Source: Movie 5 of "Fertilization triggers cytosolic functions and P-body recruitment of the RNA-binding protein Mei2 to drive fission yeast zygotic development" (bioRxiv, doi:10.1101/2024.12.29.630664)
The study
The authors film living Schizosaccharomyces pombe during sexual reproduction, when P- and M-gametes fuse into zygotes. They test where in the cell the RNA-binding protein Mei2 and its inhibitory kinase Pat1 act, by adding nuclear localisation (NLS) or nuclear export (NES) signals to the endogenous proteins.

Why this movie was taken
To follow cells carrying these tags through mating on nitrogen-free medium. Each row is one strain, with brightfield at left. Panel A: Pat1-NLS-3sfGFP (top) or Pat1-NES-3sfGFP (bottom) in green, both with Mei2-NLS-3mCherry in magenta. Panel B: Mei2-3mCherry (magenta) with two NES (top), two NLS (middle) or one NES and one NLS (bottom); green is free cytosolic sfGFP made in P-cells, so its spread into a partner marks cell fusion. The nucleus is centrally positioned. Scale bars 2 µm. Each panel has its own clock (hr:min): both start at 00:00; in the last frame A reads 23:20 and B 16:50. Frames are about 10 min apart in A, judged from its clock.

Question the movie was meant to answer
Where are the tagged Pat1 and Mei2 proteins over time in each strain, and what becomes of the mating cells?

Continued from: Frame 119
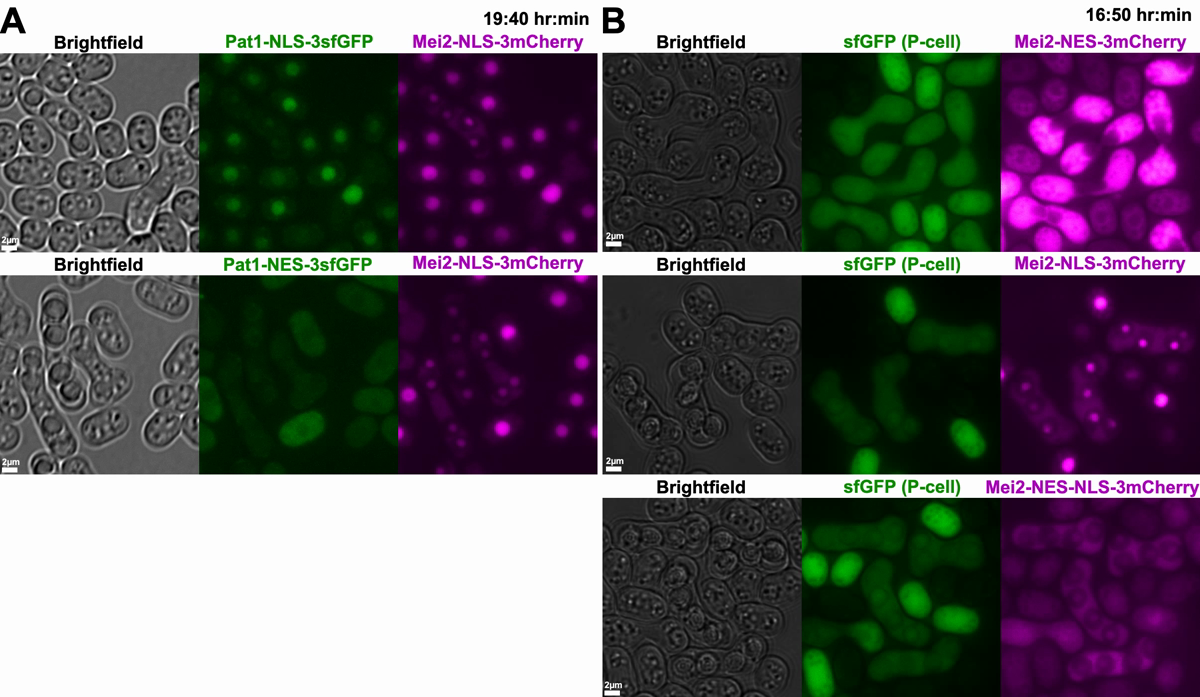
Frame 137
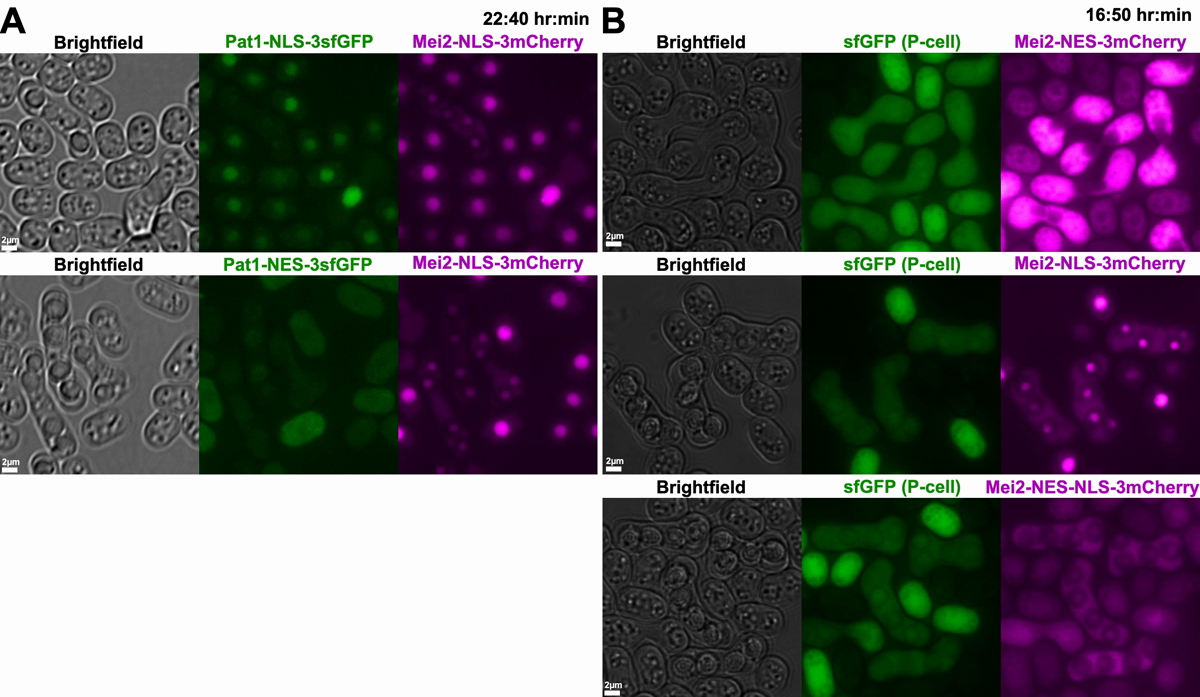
The cells in panel A have essentially reached their end states, with no new fusion or nuclear division in three hours. In the Pat1-NES row, the rounded bodies persist inside the older mated cells with small Mei2-marked nuclei and very little Pat1, as expected if spores have formed and are stable. The last zygote to finish meiosis catches up, its own rounded bodies becoming distinct from about 20:50. Their unmated neighbours still hold cytoplasmic Pat1 and one Mei2-rich nucleus each, so concentrating Mei2 in the nucleus remains insufficient, by itself, to start visible meiosis over this period.

The late Pat1-NLS zygote is the exception to completion. Roughly nine hours after nuclear fusion, it still has one nucleus rich in both proteins, with only small changes in shape. That is well beyond the roughly five hours its predecessor took to reach two nuclei, so it is probably delayed or stalled, perhaps by poor condition or prolonged starvation and imaging. Because the first zygote completed meiosis, nuclear Pat1 alone is an unlikely cause. Its Pat1 fades until about 20:30, then recovers by 21:30 as Mei2 also brightens; the joint rise suggests that the tilted nucleus moved back into focus, so Pat1 loss cannot be inferred.

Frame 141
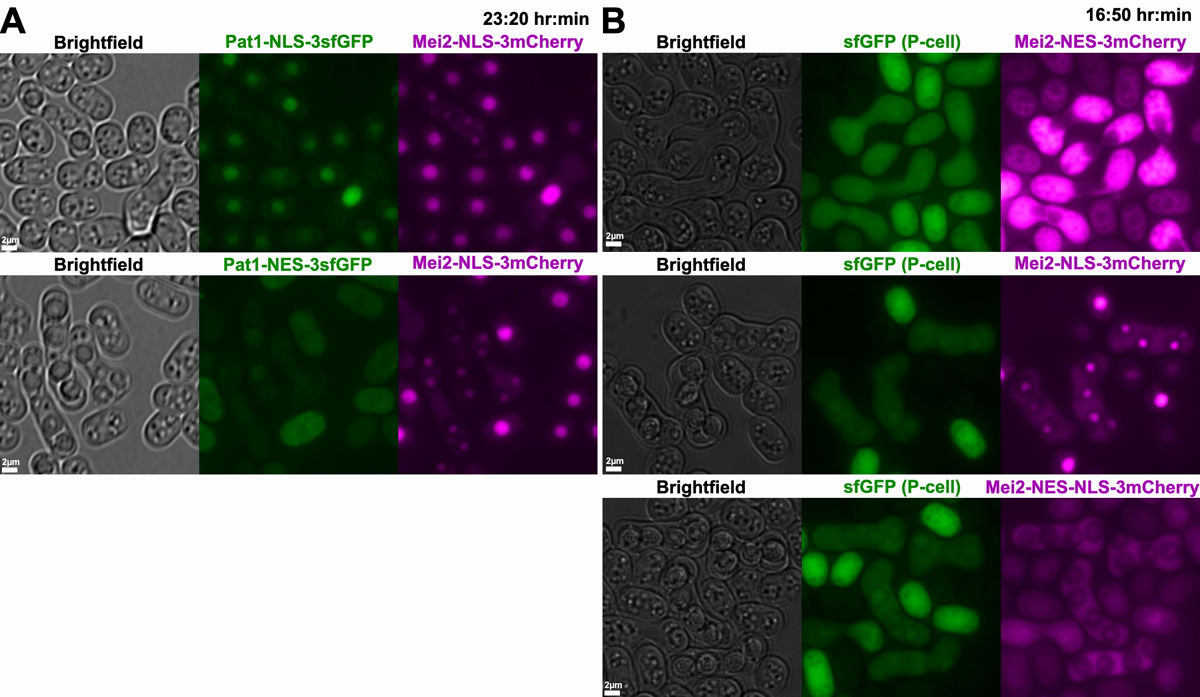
The Pat1-tagged cells did not visibly change fate in these last 40 minutes, with no new fusion, nuclear division or loss of nuclear Mei2. Rounded bodies persist in all three mated Pat1-NES cells and in the first Pat1-NLS zygote, many enclosing one small Mei2-marked nucleus with little Pat1, so both strains very probably formed spores. Slight shifts of these bodies could be settling or focus. The late Pat1-NLS zygote ends with one nucleus rich in both proteins, about ten hours after nuclear fusion, so whether it is arrested or only slow remains unresolved.

Across the movie, nuclear-targeted Mei2 supports meiosis with Pat1 directed to either compartment, whereas exported Mei2 accumulates without visible division through 16:50. Unmated cells keep nuclear Mei2 yet do not divide, which suggests that fusion must still supply a trigger, probably Mei3 inhibiting Pat1. Residual Pat1 in the nucleus, or Pat1 acting on Mei2 in transit through the cytoplasm, could maintain that restraint in Pat1-NES cells.

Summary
Starved P- and M-gametes fuse, and the zygote must then activate Mei2, which Pat1 restrains in haploid cells; earlier work shows that Mei3 relieves this restraint (PMC7815208). Mei2-NLS stays nuclear in gametes. In panel B's Mei2-NLS row, fusion is visible by 03:20, nuclei join by about 04:10, and horsetail-like movements follow. The first zygote divides its nucleus at 07:40–08:00 and has four by 08:40; the others reach four by 10:10 and 14:30, and rounded bodies enclosing single nuclei, probably spores, appear in the older two. Zygotes with Pat1-NLS or Pat1-NES follow the same order, one Pat1-NLS zygote having four nuclei by 10:10. A later Pat1-NLS zygote keeps one nucleus for about ten hours after nuclear fusion.

Mei2-NES zygotes fuse from about 00:20 and accumulate cytoplasmic Mei2, but neither divide nor visibly sporulate by 16:50. Mei2-NES-NLS is faintly nuclear-enriched in gametes; after fusion it rises through the zygote with small puncta and becomes lower in nuclei than in cytoplasm. From 08:40 onward each of the four zygotes followed loses most of it within about half an hour, and rounded bodies appear. Unmated cells keep a single nucleus throughout.

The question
The movie answers clearly for most strains. Mei2-NLS is mainly nuclear, with a cytoplasmic pool that grows in zygotes and a complete release around meiosis II; Mei2-NES fills the cytoplasm and is excluded from nuclei (07:00); Mei2-NES-NLS is mostly diffuse, with nuclear enrichment in gametes and again briefly after meiosis II. Pat1-NLS is nuclear-enriched, whereas Pat1-NES is cytoplasmic. Mei2-NLS zygotes complete meiosis with untagged or either tagged Pat1 (10:40, 16:50 and 19:40). Mei2-NES-NLS zygotes probably do too, since one shows four spots, likely nuclei, at 12:30 and spore-like bodies follow. Mei2-NES zygotes appear arrested after fusion; the legend of a companion movie from this study reports that they still replicate their DNA but do not start the divisions. The divisions and sporulation therefore appear to need Mei2 access to the nucleus, and directing Pat1 to either compartment neither prevents meiosis in zygotes nor releases it in unmated cells. The answer is only partial for residual Pat1 in the opposite compartment and for the late Pat1-NLS zygote.

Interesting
1. Mei2-NLS floods the cytoplasm around meiosis II, then returns to four nuclei within 10 to 20 minutes (10:00–10:10; 14:20–14:30). This probably reflects the transient loss of the nuclear barrier known at anaphase II (PMC7712896). I am fairly confident; Pat1-NLS disperses and returns with it, and an NLS-GFP reporter with a spindle marker would show whether all nuclear proteins escape.

2. Zygotes finishing meiosis lose cytoplasmic Mei2, whereas Mei2-NES zygotes keep theirs. Mei2 removal may depend on meiotic progression rather than time since fusion. In other work a proteasome subunit spills from the nucleus at anaphase II (PMC7712896), close to when Mei2 falls here, so proteolysis is plausible. The difference is clear but the mechanism is a guess. Blocking meiosis at defined stages, or inhibiting the proteasome, while measuring Mei2 would test it.

3. Mei2-NES-NLS moves from slight nuclear enrichment in gametes to nuclear depletion in zygotes before the first division, and those zygotes still seem to sporulate. Fusion may shift Mei2 toward the cytoplasm, with a small or brief nuclear pool being enough. I am moderately confident of the shift, less of its meaning; a nuclear marker and graded export strengths would show how little nuclear Mei2 suffices.

